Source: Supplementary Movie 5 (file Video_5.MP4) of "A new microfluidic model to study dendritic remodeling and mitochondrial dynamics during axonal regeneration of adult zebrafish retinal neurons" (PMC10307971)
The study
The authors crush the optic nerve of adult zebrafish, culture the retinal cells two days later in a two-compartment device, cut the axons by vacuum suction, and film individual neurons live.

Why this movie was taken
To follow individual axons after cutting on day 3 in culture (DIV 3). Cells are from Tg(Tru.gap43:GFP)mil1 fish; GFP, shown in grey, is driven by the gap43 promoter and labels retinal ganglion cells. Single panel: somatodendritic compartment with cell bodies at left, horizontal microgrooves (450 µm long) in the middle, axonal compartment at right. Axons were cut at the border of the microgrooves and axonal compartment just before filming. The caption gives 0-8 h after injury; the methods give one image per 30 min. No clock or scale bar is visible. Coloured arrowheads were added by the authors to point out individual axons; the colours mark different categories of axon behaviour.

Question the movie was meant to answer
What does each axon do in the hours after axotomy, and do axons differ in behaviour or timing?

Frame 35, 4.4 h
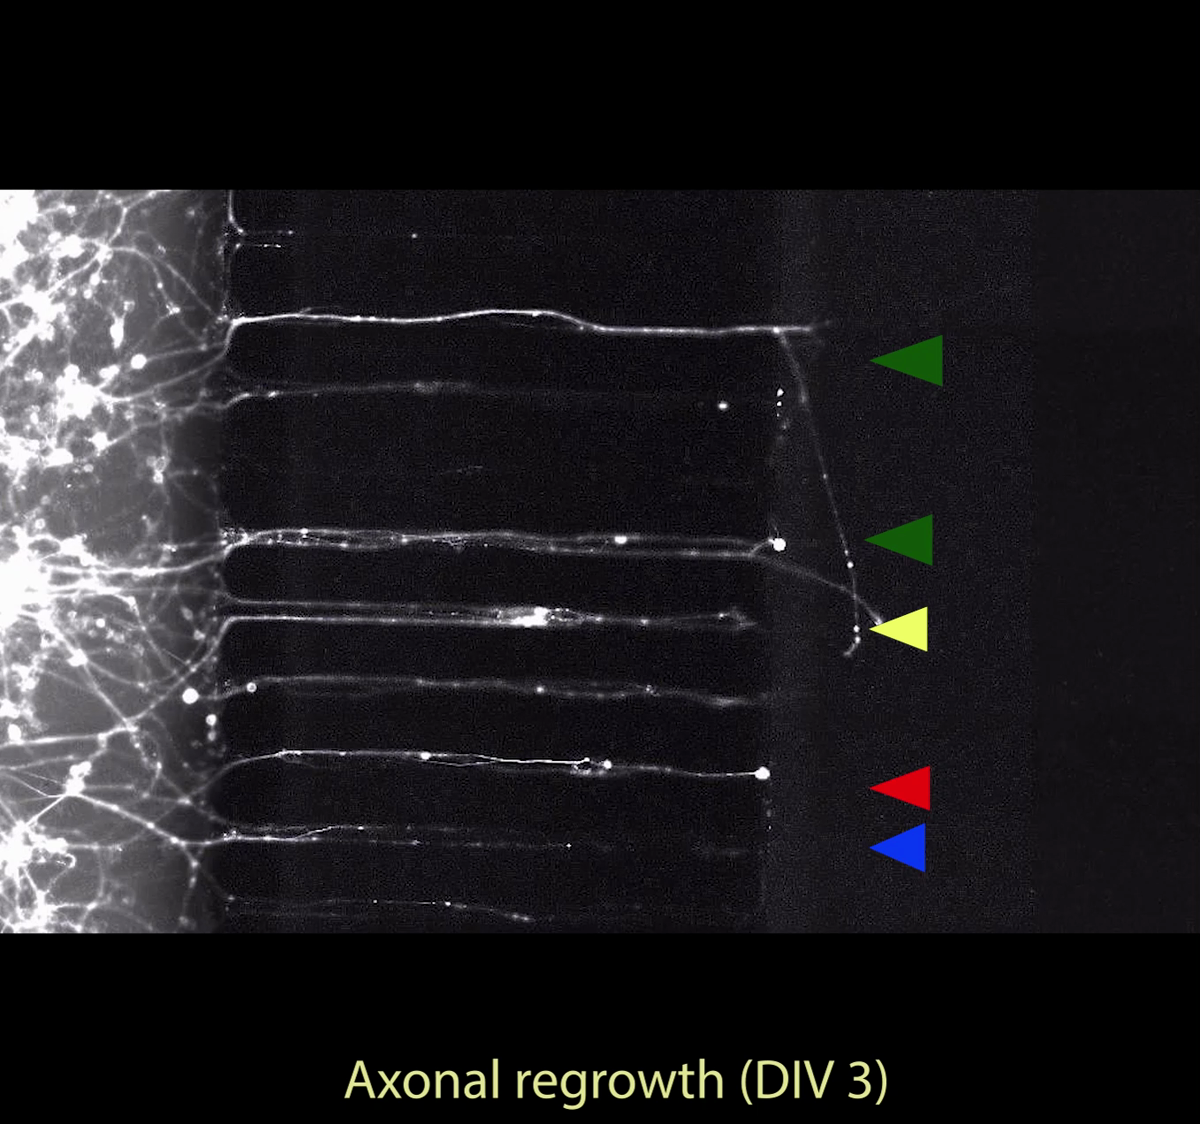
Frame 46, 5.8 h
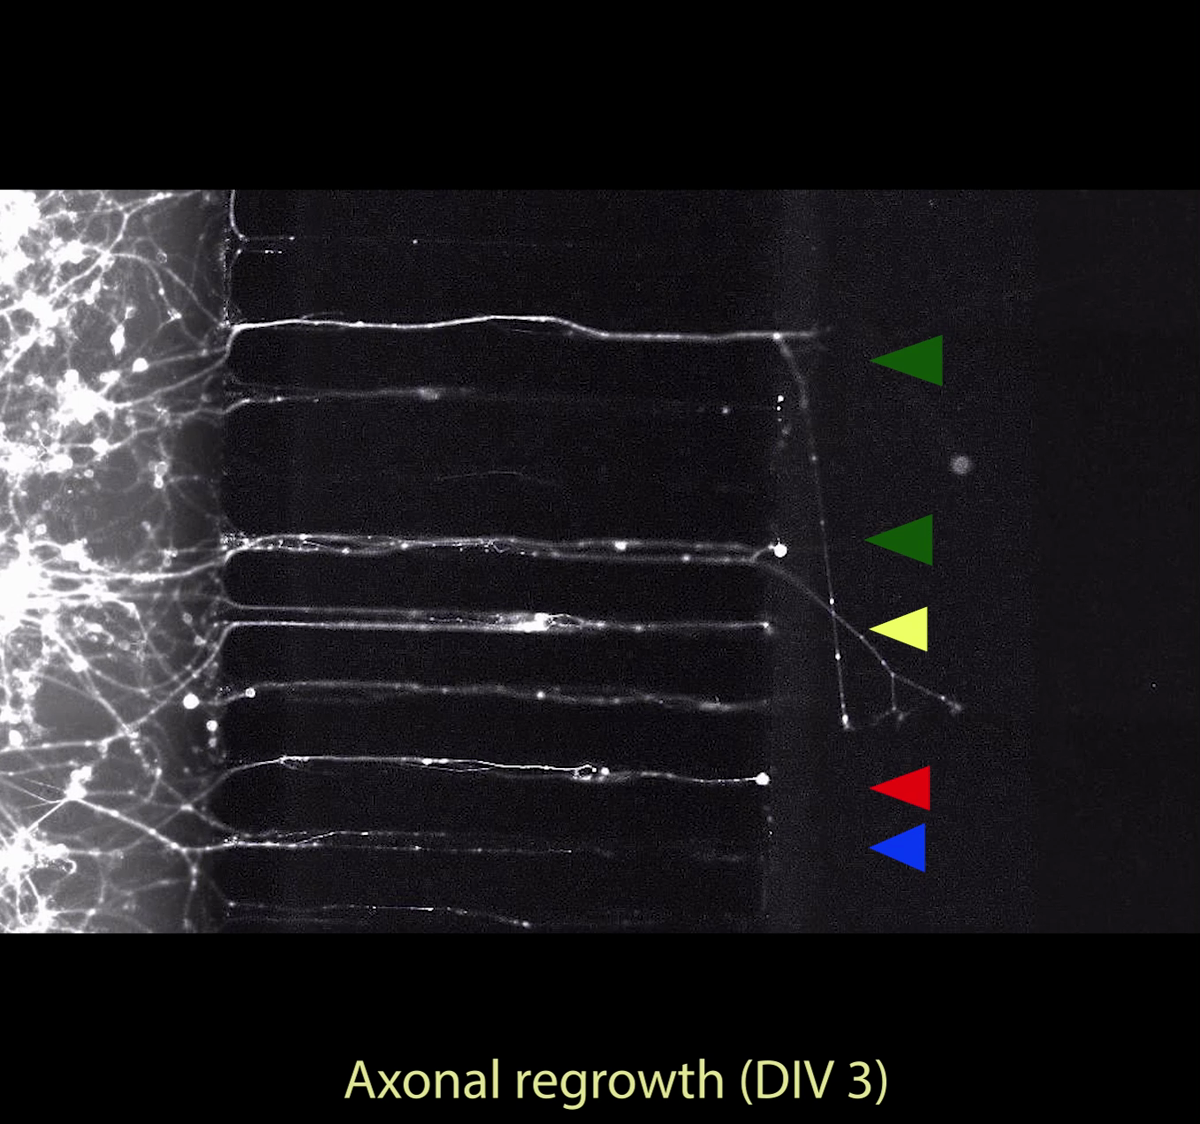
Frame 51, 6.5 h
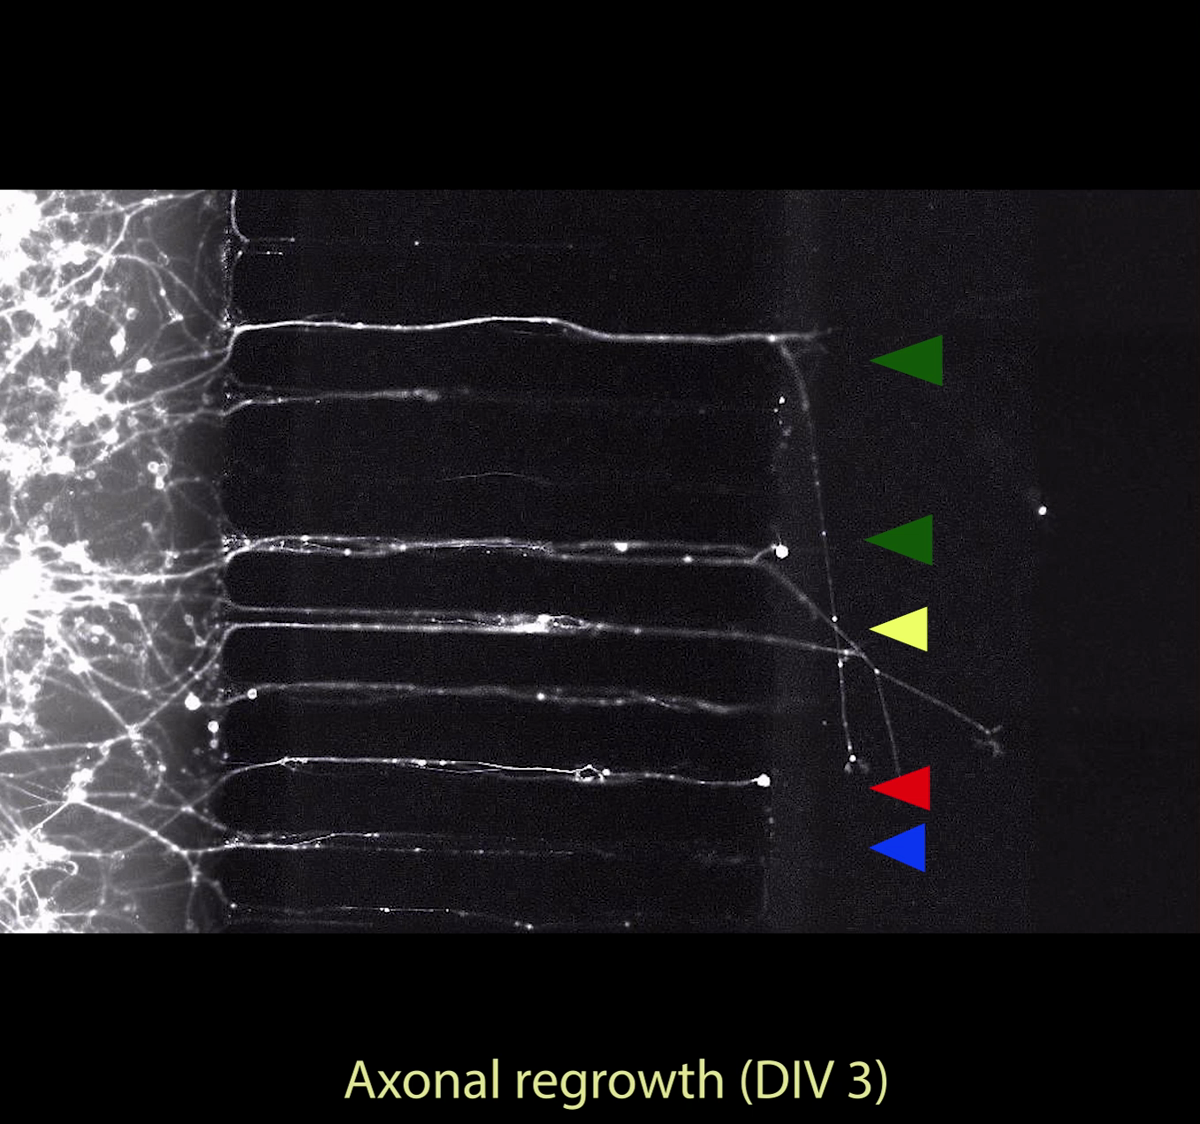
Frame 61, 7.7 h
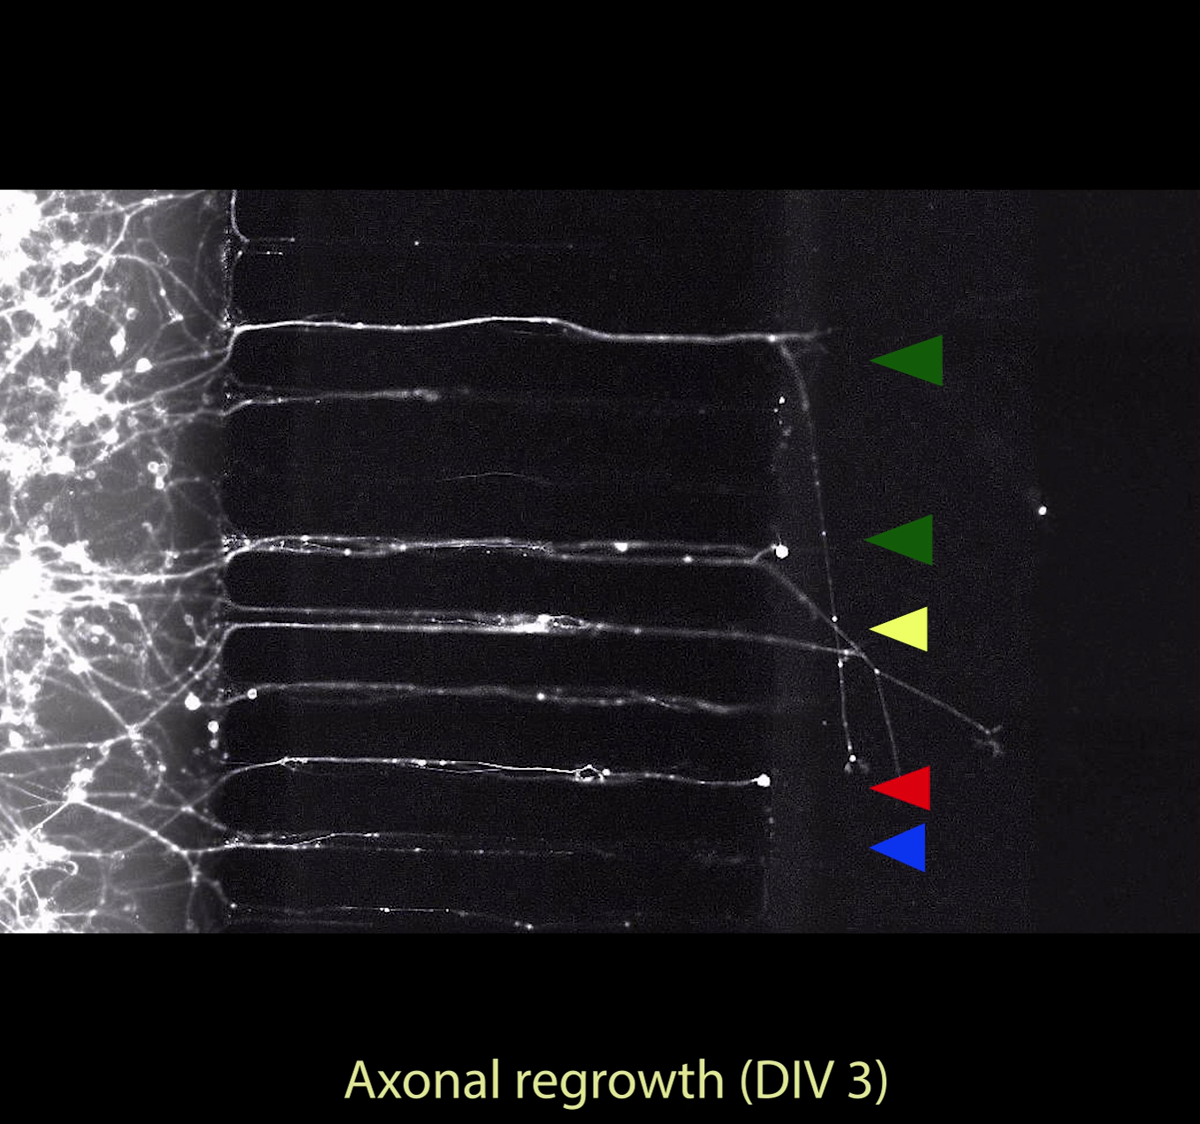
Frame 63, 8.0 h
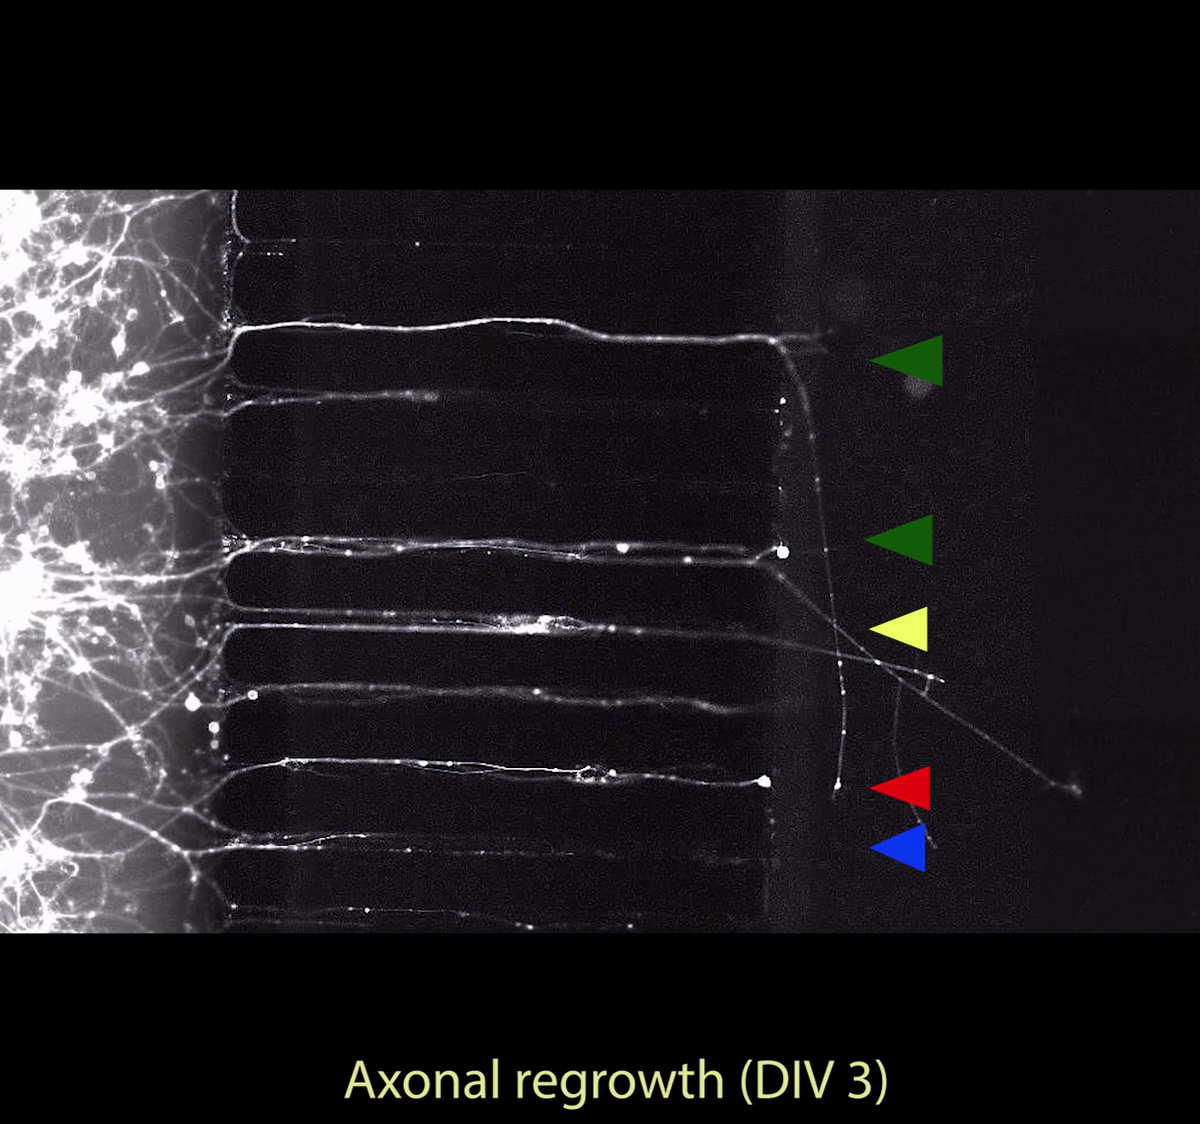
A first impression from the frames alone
Outgrowth leaves behind the cut tip while the end bulb persists. Frames: the new process leaves about 20-25 µm behind the bulb and the bulb is neither consumed nor displaced through 8.0 h. At 0.0 h a lower fibre in the same groove hooks up to the bulb; from 4.4 h a fibre in that position continues straight out. Inference: regeneration may proceed by sprouting from the intact shaft while the damaged end is left as a dead end, so bulb persistence is a poor sign of failure. A second axon in the groove growing past is a real alternative.

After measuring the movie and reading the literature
New process leaves behind a persisting cut bulb
In one groove, after fish nerve fibres were cut, a new process grew out from about 26 µm behind the bright swollen end, which stayed in place; such side growth is already described in cut rat brain axons, and here we cannot tell whether one fibre or two were involved.

What decides the interpretation could not be tested: whether the bulb and the new process belong to one neuron. Several labelled fibres share the groove, and measuring widths did not separate strands. The result rests on one event, in 1 of 2 axons marked regenerating, with 0 repeats in 1 testable movie.

The observation itself holds. After the cut, a bright bulb sits at the groove exit, joined by a hooked neck to the lower fibre. It stays in place through all 8 distinct images. Between the images starting at frames 30 and 35 a process appears, leaving from the bend 26 µm behind the bulb, and it reaches about 330 µm by the end.

Two further features were measured. The neck loses 63% of its signal in the image where the process appears; the static red axon's neck does not. And a faint stub already points ahead at the bend from the first image. Both fit one axon growing from its shaft, and both fit two bundled axons of which one leaves. An uncut newcomer is less likely, as no cone is seen travelling the distal fibre whereas the neighbouring groove's is caught, but images are sparse and the shaft test is mixed: two windows fall, one rises slightly and one rises clearly. Also against a special link between bulb change and sprouting, the red axon's bulb shrinks without outgrowth.

The paper marks the axon as regenerating and, in passages read, says nothing of its origin. Fig. 5B has a similar uncommented pair of blunt end and diverging fibre, with the same one-or-two-axon doubt. Fig. 6 and Supplementary Fig. 4 are sampled too coarsely to help.

The kind of event is known: in cut rat cortical axons, 'ectopic growth' from the side, usually within 100 µm of the bulb, is one of three outcomes and is scored with regeneration. What may be new is the setting and the neck dimming, in one case. That bulb persistence is a poor sign of failure is not tested here, as one event gives no rate.

Verdict: observation confirmed; same-axon sprouting about 50%; new case of a known kind. Sparse labelling with imaging every few minutes would settle it.

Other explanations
1. Two cut axons bundled in the lower fibre and hook; one leaves and regrows, the other keeps the bulb (about 30%). For: several fibres in the groove; predicts neck dimming and slight narrowing (4.4 to 3.8 px), and fits the early stub. Against: two strands are never resolved.
2. An uncut, newly outgrowing axon arrives along the groove (about 15%). For: the paper reports this in occupied grooves; one shaft window rises by 88; a cone could cross in an unsampled gap. Against: the three usable distal windows average slightly down, where about +130-150 is expected; no travelling cone; does not explain neck dimming; authors' arrowhead is green, not yellow.
3. The 'bulb' is a swelling or debris at the border and not a terminal end (about 5%). For: a spike runs up from it toward a remnant of the upper axon and fades (6635 to 1498). Against: a bright continuous neck.
4. Drift, focus or display artefact: below 1%; registered, present in 4 of 4 later images, red neck stable.

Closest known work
PMC5779230 (opened) is nearest: rat cortical neurons, laser axotomy in vitro, 10-20 h time-lapse. Three outcomes after bulb formation: regrowth from the bulb, failure, or 'ectopic growth (formation of a new axon branch from the side of the cut axon, usually within 100 µm of the bulb)', pooled with regeneration in scoring. Same: side origin near a bulb (26 µm here), counted as regeneration. Differs: mammalian, transfected cells. Left as possibly new: adult zebrafish retinal axons, and the neck dimming at the moment the process appears; the passages read do not mention it.
PMC7347967 (opened): review of axon tips; passages read do not describe this. PMC7293241 (opened): zebrafish Mauthner axons first form multiple sprouts; no bulb left behind in passages read. PMC3780720 (opened): no match for the words searched.

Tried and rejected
Continuous timing: rejected, 8 distinct images. Unchanged bulb brightness: rejected, saturated. My earlier claim that the shaft does not brighten: narrowed, since one window rises by 88. Strand counting by width: inconclusive; neck narrows only slightly and shaft width stays about 5-7 px. Bright thin mid-groove neurite as source: its main tip is near x 580 at frame 63, but a faint leading segment at x 590-610 in frame 35 was not followed. Bulb shrinkage as a sign of sprouting: rejected, the red axon's bulb also shrinks (area above 128: 111 px at frame 30, 76 at 35, 58 at 63) and shifts back about 10 px without outgrowth. Top green axon as a repeat: not counted; its process leaves behind a short blunt tip, but it is already there in the first image and there is no bulb. Video 1 as a repeat: rejected.

